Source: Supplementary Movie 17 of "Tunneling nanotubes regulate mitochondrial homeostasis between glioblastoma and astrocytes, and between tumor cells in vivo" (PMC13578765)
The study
The authors study tunneling nanotubes, thin membrane bridges between cells, and ask whether mitochondria pass through them between tumor cells and their neighbours, in culture and in living mice.

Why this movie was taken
It belongs to the in vivo part, where human HN12 head and neck squamous carcinoma cells are imaged in the tongue of a live, anaesthetised nude mouse by two-photon intravital subcellular microscopy. A 1:1 mix of two HN12 populations was injected under the tongue surface: donor cells with mitoGFP (mitochondria) and LifeAct-BFP2 (actin), and acceptor cells with F-tractin-mCherry (actin). No detailed legend was available; from the methods, green is most likely the donor signal (one detector collects both mitoGFP and LifeAct-BFP2), red the acceptor cells, and cyan collagen fibres seen by second-harmonic generation. Single panel. The printed clock runs from 0 to 100 min over 51 frames, so about 2 min per frame. Scale bar 50 µm.

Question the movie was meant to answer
How are the tumor cells arranged in the living tongue, and what do they do over time?

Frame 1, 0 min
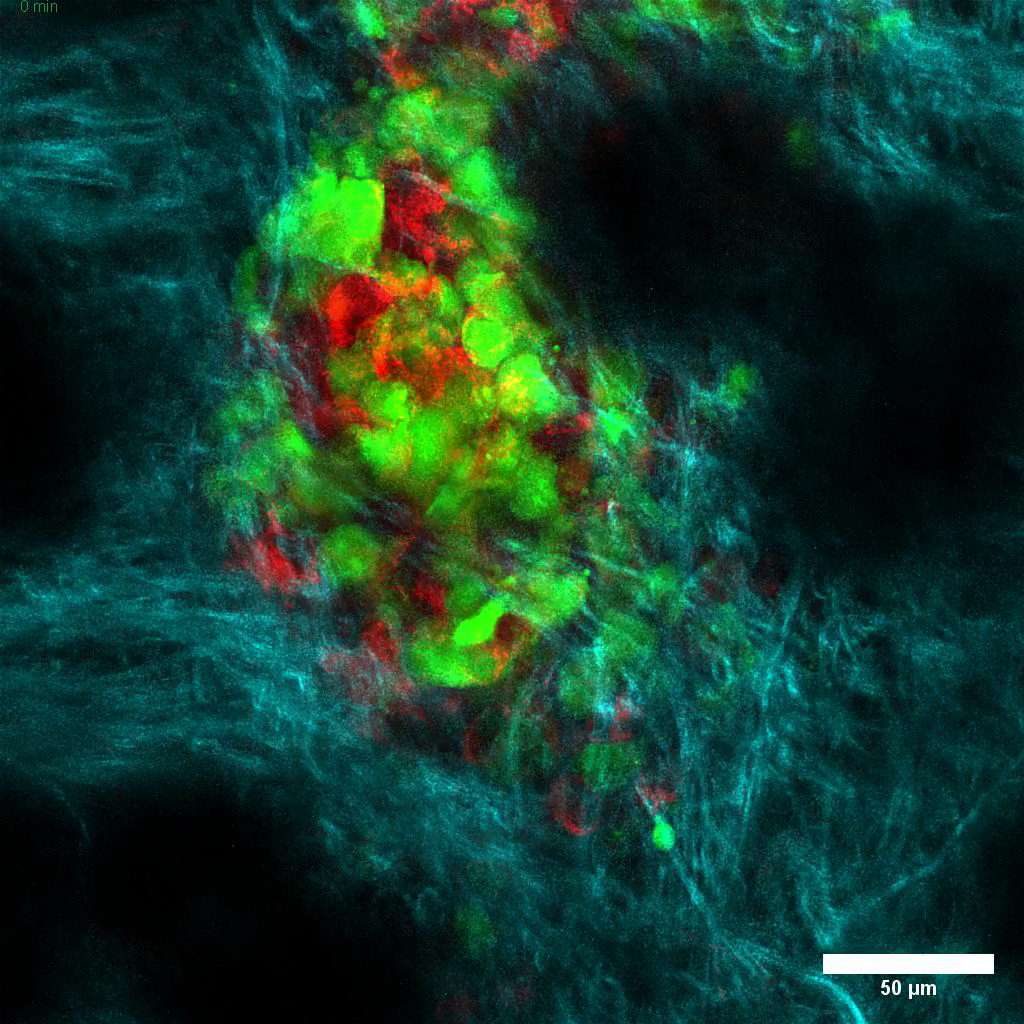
Human HN12 carcinoma cells are growing as a compact nest within the collagen of a living mouse tongue. Squamous carcinoma cells, like their parent epithelium, tend to hold together through cell-cell junctions while cortical actin sets their shape and drives protrusion. Thin actin-based bridges could also link neighbours and carry mitochondria, and mixing donors with acceptors places possible givers and receivers side by side.

At this moment the two populations are intermingled: rounded donor cells, mostly 10–20 µm across, press directly against F-tractin-mCherry acceptors in a nest at least 180 µm long, which continues into more labelled cells beyond the imaged area. Some acceptors at the margin appear as hollow rims, as expected for cortical actin. Collagen fibres skirt the nest and cross its surface, and toward one end the nest loosens into dimmer cells interspersed with fibres. That could be early invasion, or simply how the injected suspension spread. A small donor body, about 7 µm wide, lies beside a fibre beyond the main mass; it may be a rounded cell or a fragment.

Mixed signal inside the nest does not show mitochondrial transfer, because cells overlap in depth and the donor detector combines mitochondria with actin. No nanotube is clearly resolved. The coming frames can test whether cells move, protrude or exchange neighbours.

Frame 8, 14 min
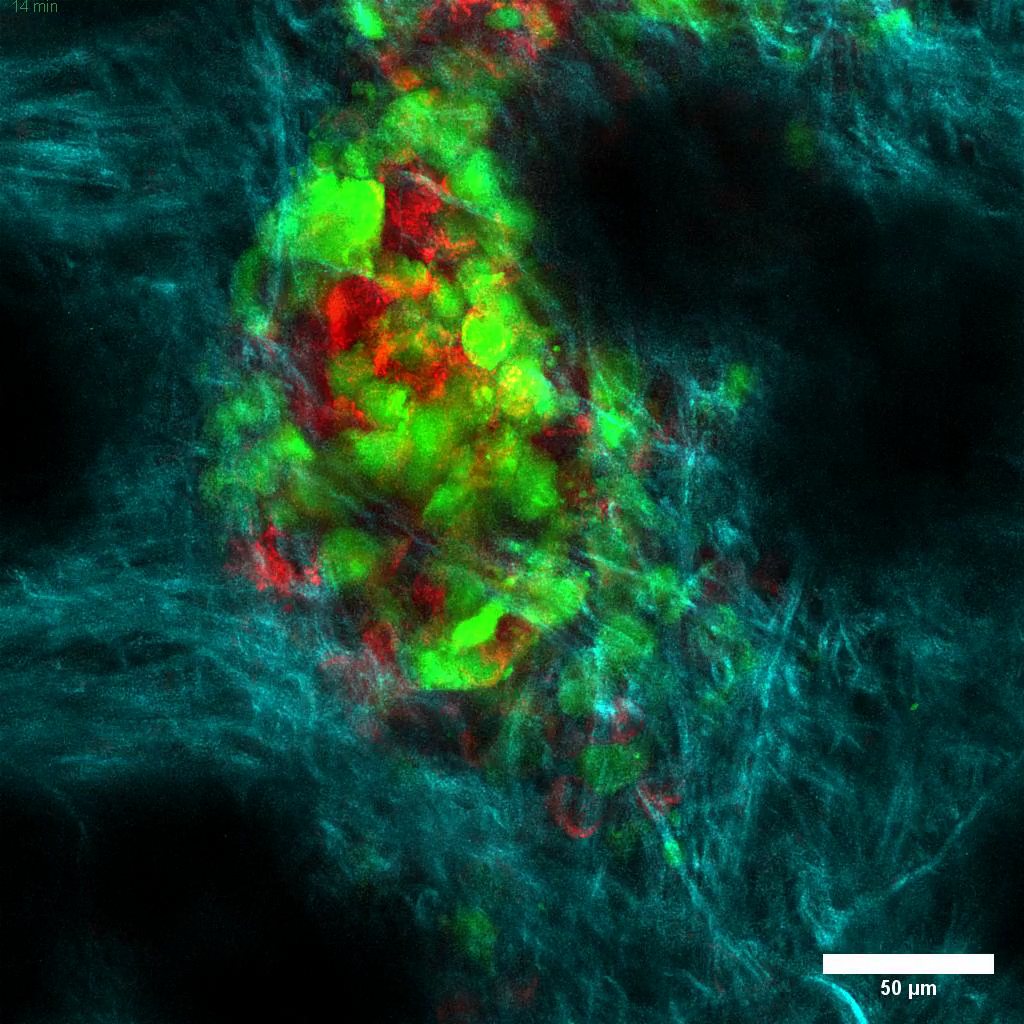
Over these 14 minutes the carcinoma nest behaves as a stable, packed tissue. Donors and F-tractin acceptors keep the same neighbours, the bright elongated donor near the nest's lower end stays in place, and cells and collagen alike move by less than about 1 µm. No cell leaves the nest and no bridge is resolved. Cell-cell adhesion and confinement by collagen probably restrain movement, although many carcinoma cells migrate too slowly for 14 minutes to reveal much. Small changes at acceptor edges could be cortical actin remodelling or slight shifts in focus.

The exception is the small donor body beside the fibre. Between 0 and 2 min it jumps about 5–6 µm further along the fibre, becoming dimmer and covering a smaller area, and then it stays where it stopped. The fibre and the cells around it did not move or change focus during the jump, so tissue drift does not explain it. At 2.5 µm/min or more, this is fast for a crawling carcinoma cell; a small rounded cell or fragment could have slipped along the collagen and partly out of the optical section. Dimming alone does not show death or loss of mitochondria.

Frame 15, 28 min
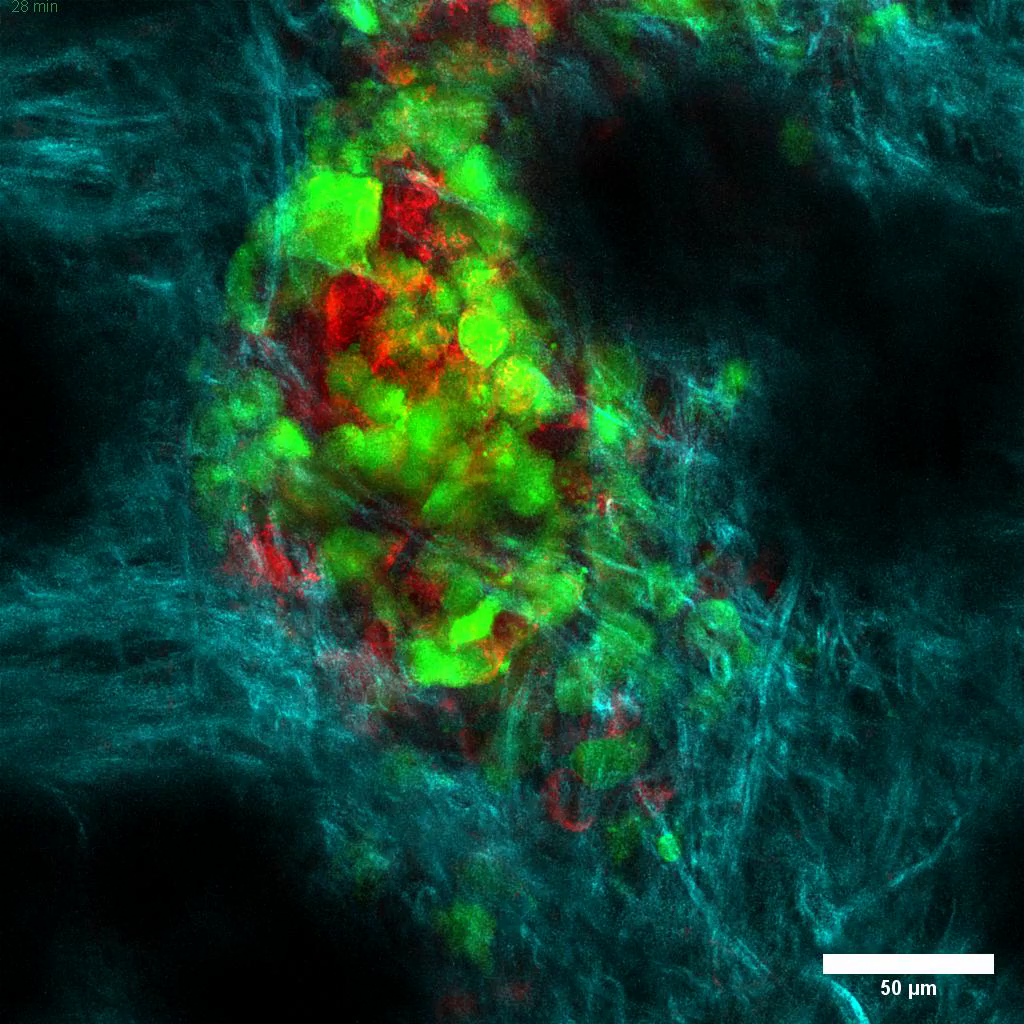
The carcinoma nest remains a cohesive tissue through 28 minutes. Donors and acceptors still hold the same neighbours: the large donor near the upper margin, the rounded donor beside the F-tractin-rich core and the elongated donor near the lower end all keep their places. Junctional adhesion and crowding probably still outweigh the cells' motility. No cell can be followed out of the nest, and no bridge is resolved between populations.

Several donors at the nest's flank, and a rounded one among the fibres beyond it, now have clearer outlines, while some acceptors look less uniformly filled. Because collagen detail also changes slightly, a small depth shift probably explains this better than new protrusion or actin remodelling.

The small donor body beside the fibre makes no further progress. It slips back by up to 2 µm while nearby tissue drifts about 1 µm the same way, and its outline becomes fuller again, from about 40 to 55 µm² in section, without regaining its first brightness. A depth change could account for the fuller outline, and nothing here suggests steady sliding along collagen or ongoing loss of mitoGFP.

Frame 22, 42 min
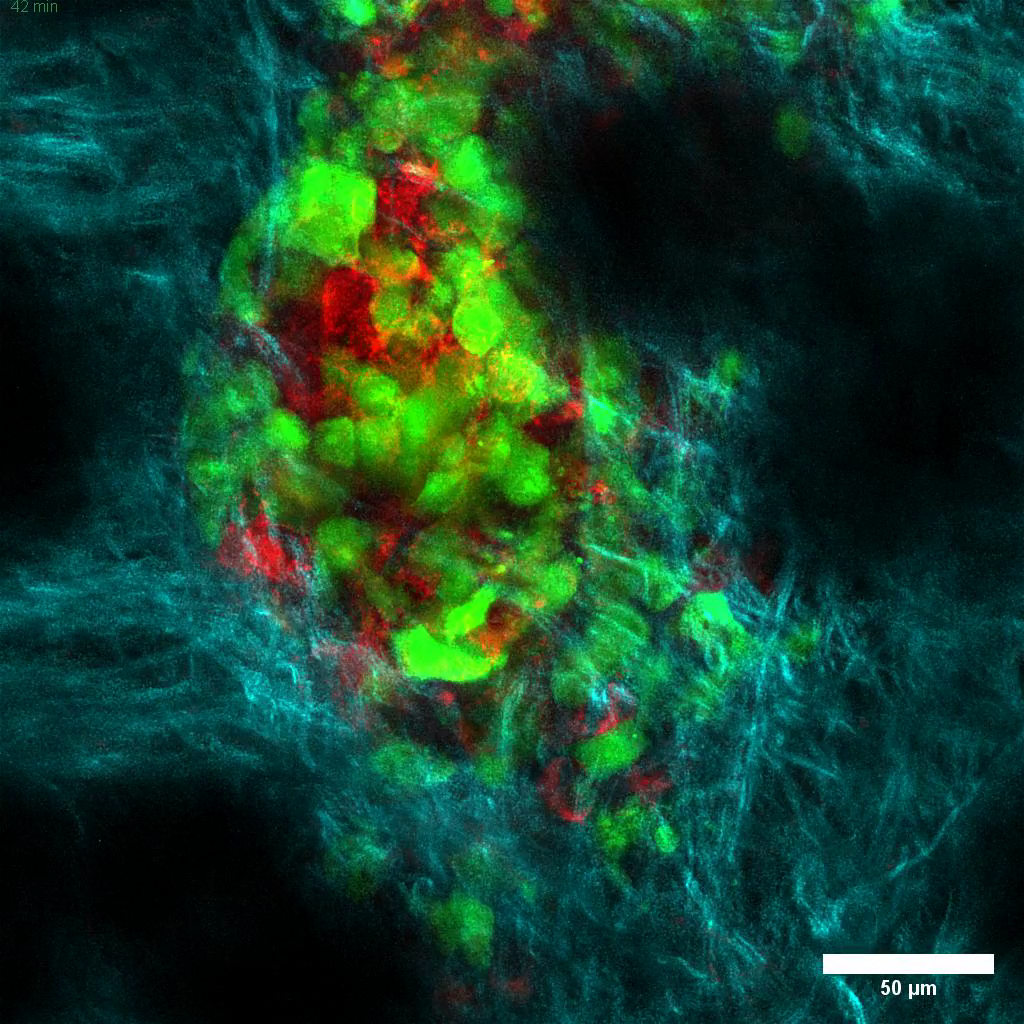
The carcinoma cells still hold together as one nest, with donors and F-tractin acceptors keeping their neighbours while the whole tissue begins to drift. The large upper donor, the rounded donor beside the acceptor-rich core and the lower donor pair all shift the same way by about 2–4 µm, and collagen on both sides of the nest moves with them by about 2–3 µm. Such a shared shift means the tongue moved or relaxed under the microscope, not that the cells crawled.

Depth probably explains much of what looks new. Fibres crossing the nest fade as the lower donor looks fuller, a donor among the fibres beside the nest brightens strongly, and others appear below it. These gradual, scattered changes suggest that the section now cuts deeper beneath the collagen, not that these cells gained mitoGFP or invaded.

The small donor body keeps its brightness and is carried back with the surrounding tissue, while the stretch of fibre beside it fades. It shows no sliding of its own. No connecting nanotube is resolved.

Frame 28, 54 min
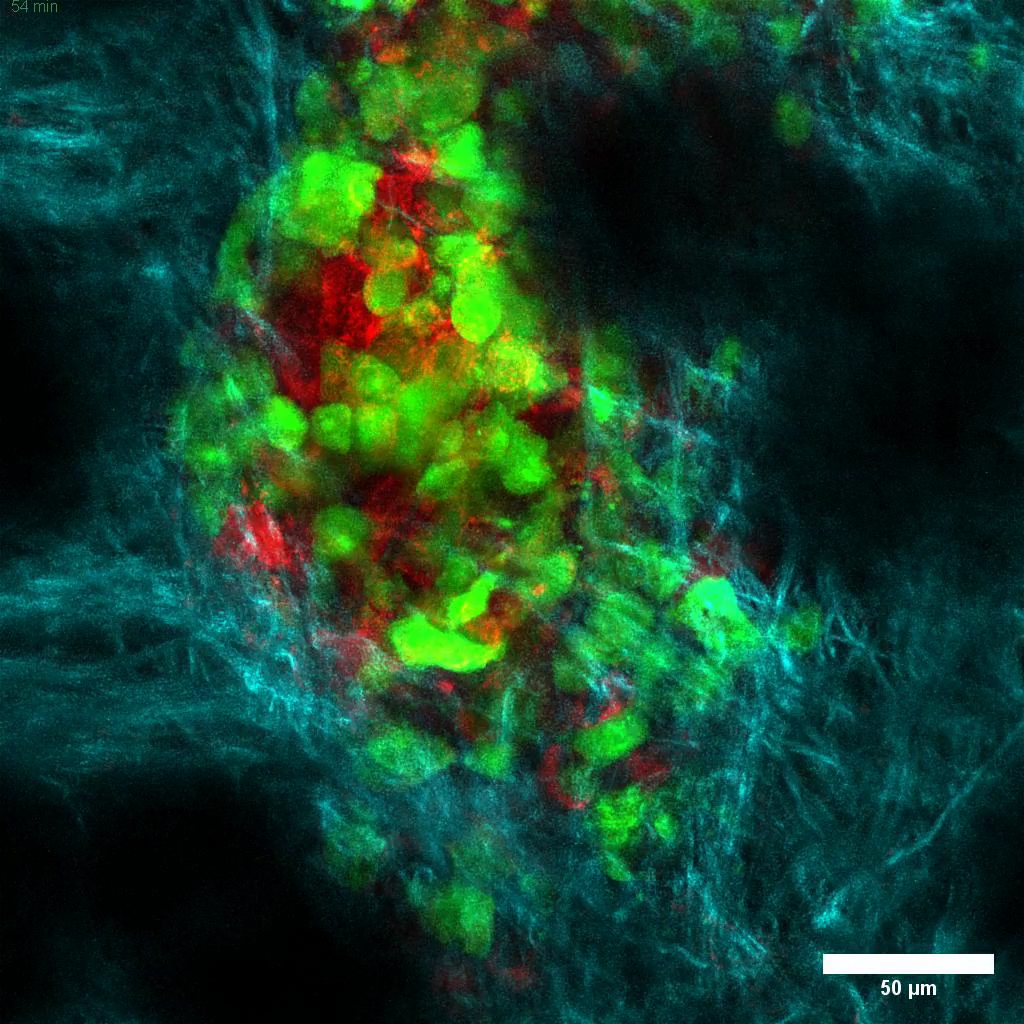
The carcinoma nest again keeps its organisation: donors and F-tractin acceptors hold the same neighbours, the lower donor pair stays against its acceptor partner, and no cell leaves or exchanges place. Almost an hour without rearrangement strengthens the view that crowding and probably junctional adhesion hold these cells, though very slow migration would still be missed. Nest cells, outlying donors and the collagen around them continue to drift together, by about 3 µm.

Donors in the core now appear as separate, rounded cells, with F-tractin signal around some of them. Near the nest's lower end, an arc-shaped acceptor that was hollow now has donor signal in its concavity, nearly twice as strong as at 42 min, while its F-tractin rim hardly changes. Beside it the small donor body fades into a brightening donor cluster. Changes in so many cells at once fit a deeper section better than rounding, new actin assembly or one cell entering another, although a donor pressing into the arc cannot be excluded. The large upper donor shows a small ring inside its outline, perhaps a vacuole, an engulfed body or an overlapping cell. No nanotube or mitochondrial passage is resolved.

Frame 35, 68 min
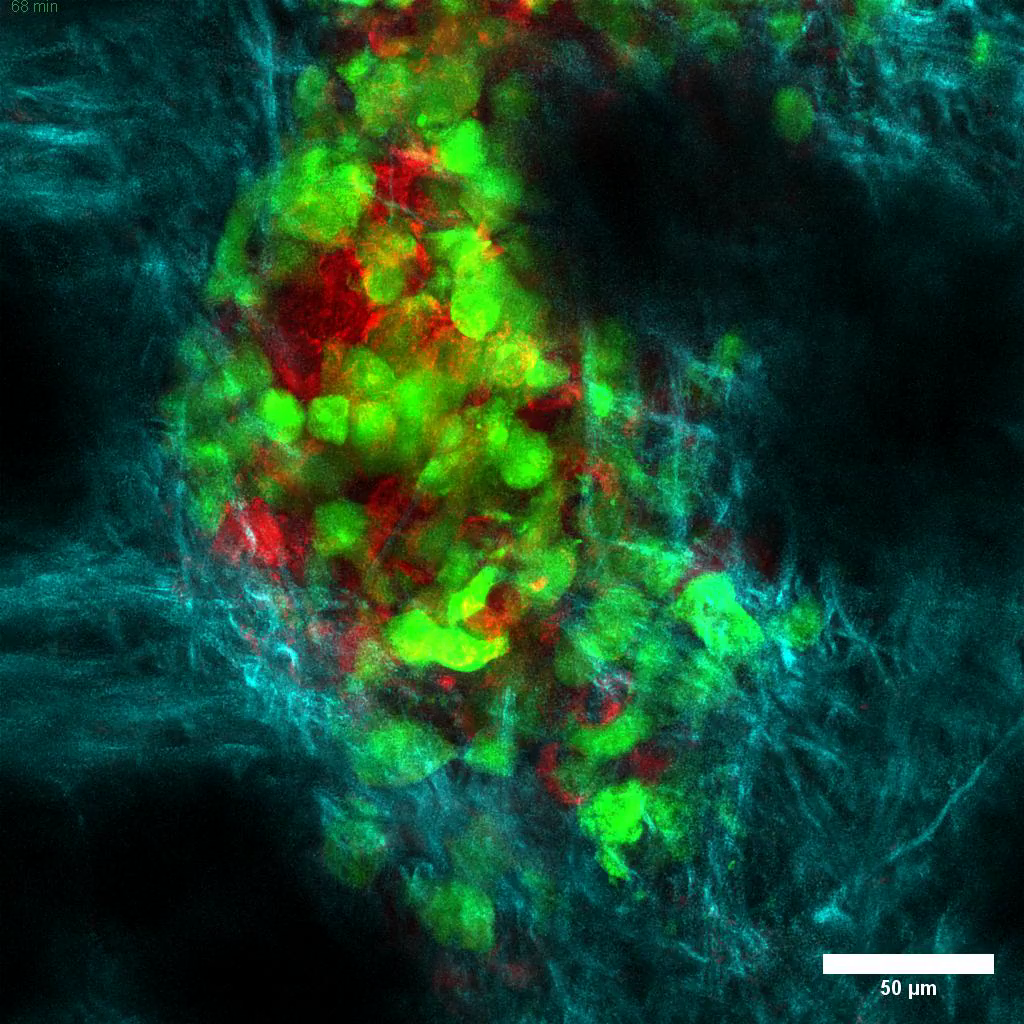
The carcinoma nest is still held in a fixed arrangement, with donors and F-tractin acceptors keeping their neighbours. Core cells shift together by only about 1–2 µm, so residual tissue movement explains this better than crawling.

The acceptor wedged beside the lower donor pair gradually shows a rounder body, and mixed signal now extends onto the donor's adjoining edge. The two cells probably overlap in depth along a broad contact; transfer of mitochondria cannot be inferred from this. Below them, a broad donor tapers more clearly toward a smaller donor. The narrow link between their tips was already present, and it carries nearly as much collagen signal as donor signal, so it is probably a fibre crossing a small gap at least in part. It joins two donors and gives no evidence of passage to an acceptor.

The large upper donor dims and now looks like several packed cells, making overlap a likelier explanation for its earlier ring than a vacuole or engulfed body. Among the fibres below the nest, one donor cluster instead becomes fuller and brighter without advancing. These opposite changes fit a slight change in depth better than mitoGFP loss or gain.

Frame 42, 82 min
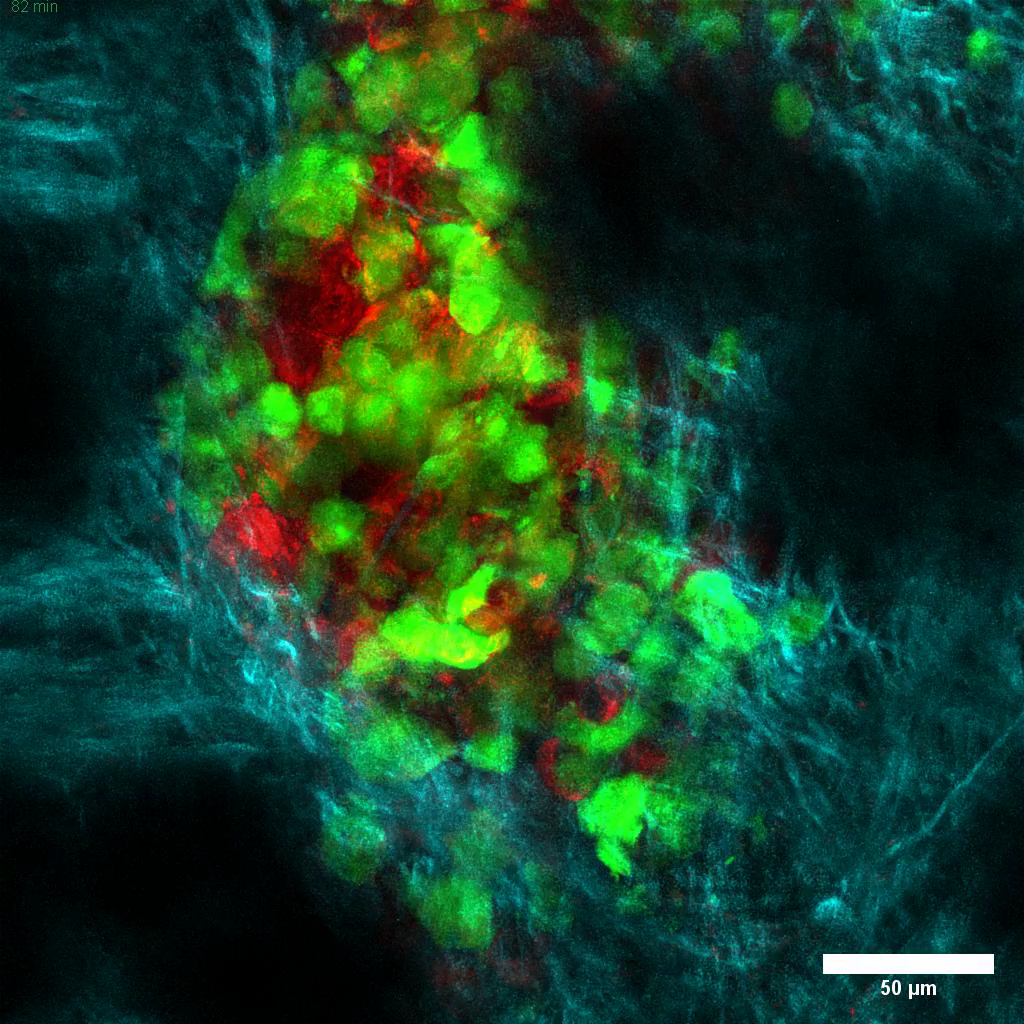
The carcinoma nest still holds its arrangement at 82 minutes: the lower donor pair stays against its acceptor partner, core cells move together by only about 1–3 µm, and none leaves or trades neighbours. The tapered contact between the two donors below also persists without visibly lengthening or breaking.

Below the nest, one acceptor now shows a clearer F-tractin rim around a dark centre, about 12 µm across, as expected when the section cuts through the actin cortex of a rounded cell. The donor beneath it now fits against that rim as a crescent, more curved than at 68 min. Two cells pressed together would take such shapes, and a deeper cut through them would reveal the same thing; partial engulfment of the acceptor cannot be excluded, but the donor does not close around it. The neighbouring arc-shaped acceptor, with a donor in its concavity, is unchanged.

The acceptor at the nest's flank looks fuller as the collagen crossing it fades, and the donor beside the lower pair brightens. Together, these changes again suggest a slightly deeper section rather than actin assembly or mitoGFP gain. No nanotube or mitochondrial passage is resolved.

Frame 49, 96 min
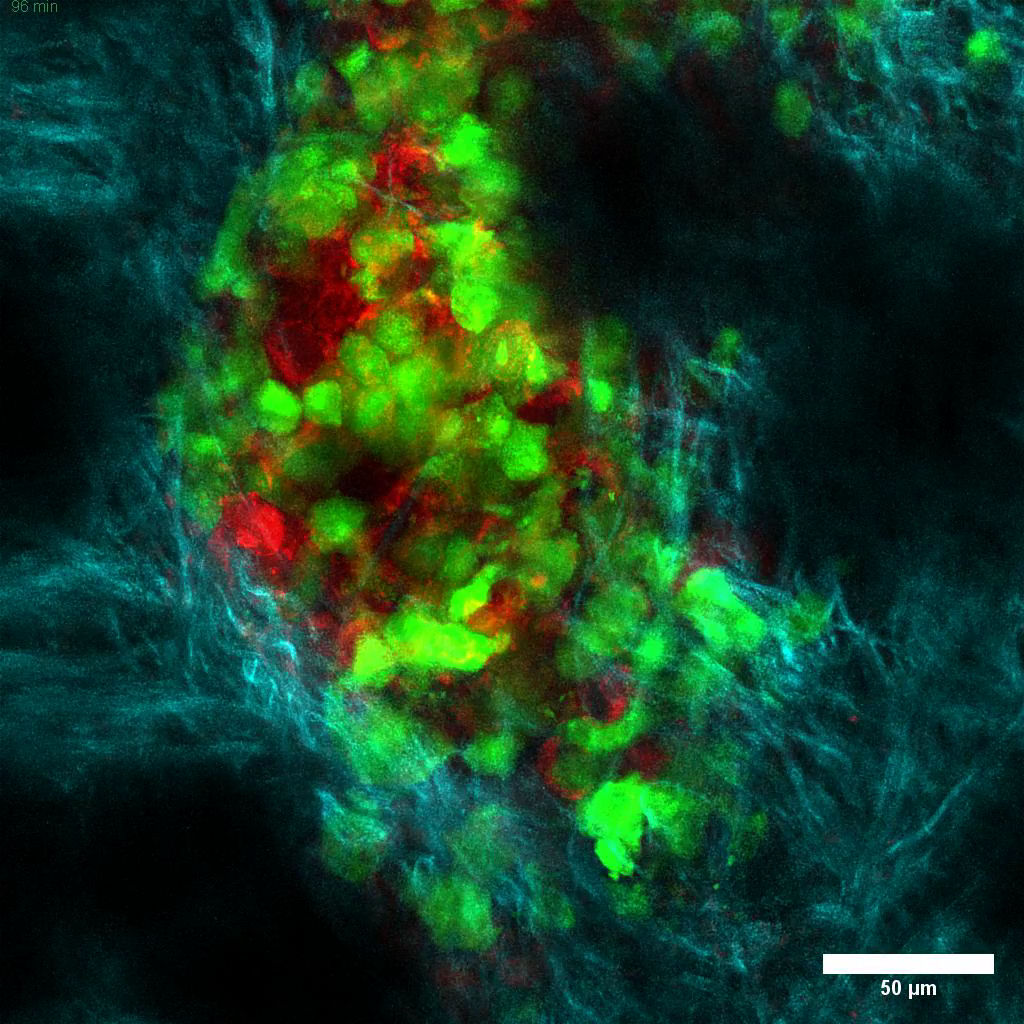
The carcinoma nest keeps its architecture to 96 minutes: donors and F-tractin acceptors retain their neighbours, the arc-shaped acceptor still does not close around its donor, and no cell leaves. The tissue drift has also almost stopped, to well under 1 µm in these 14 minutes across most of the field, and no individual movement emerges without it. Over this window the nest behaves as a packed, non-migrating mass, probably held by adhesion and crowding, although slower invasion over hours or days would be missed.

The donor adjoining the lower pair brightens steadily, and two neighbouring donors in the core look more angular, with a narrow gap still between them. Flat sides are what closely packed cells would show, but a new section through each cell could produce the same outline. The flank acceptor's F-tractin signal stays about the same while collagen over it thins further. Collagen signal falls slightly across the field, including a long fibre far from the nest, so a change of depth explains these changes better than mitoGFP gain.

The tapered donor–donor contact persists with a similar faint link between its tips. No nanotube or mitochondrial passage is resolved.

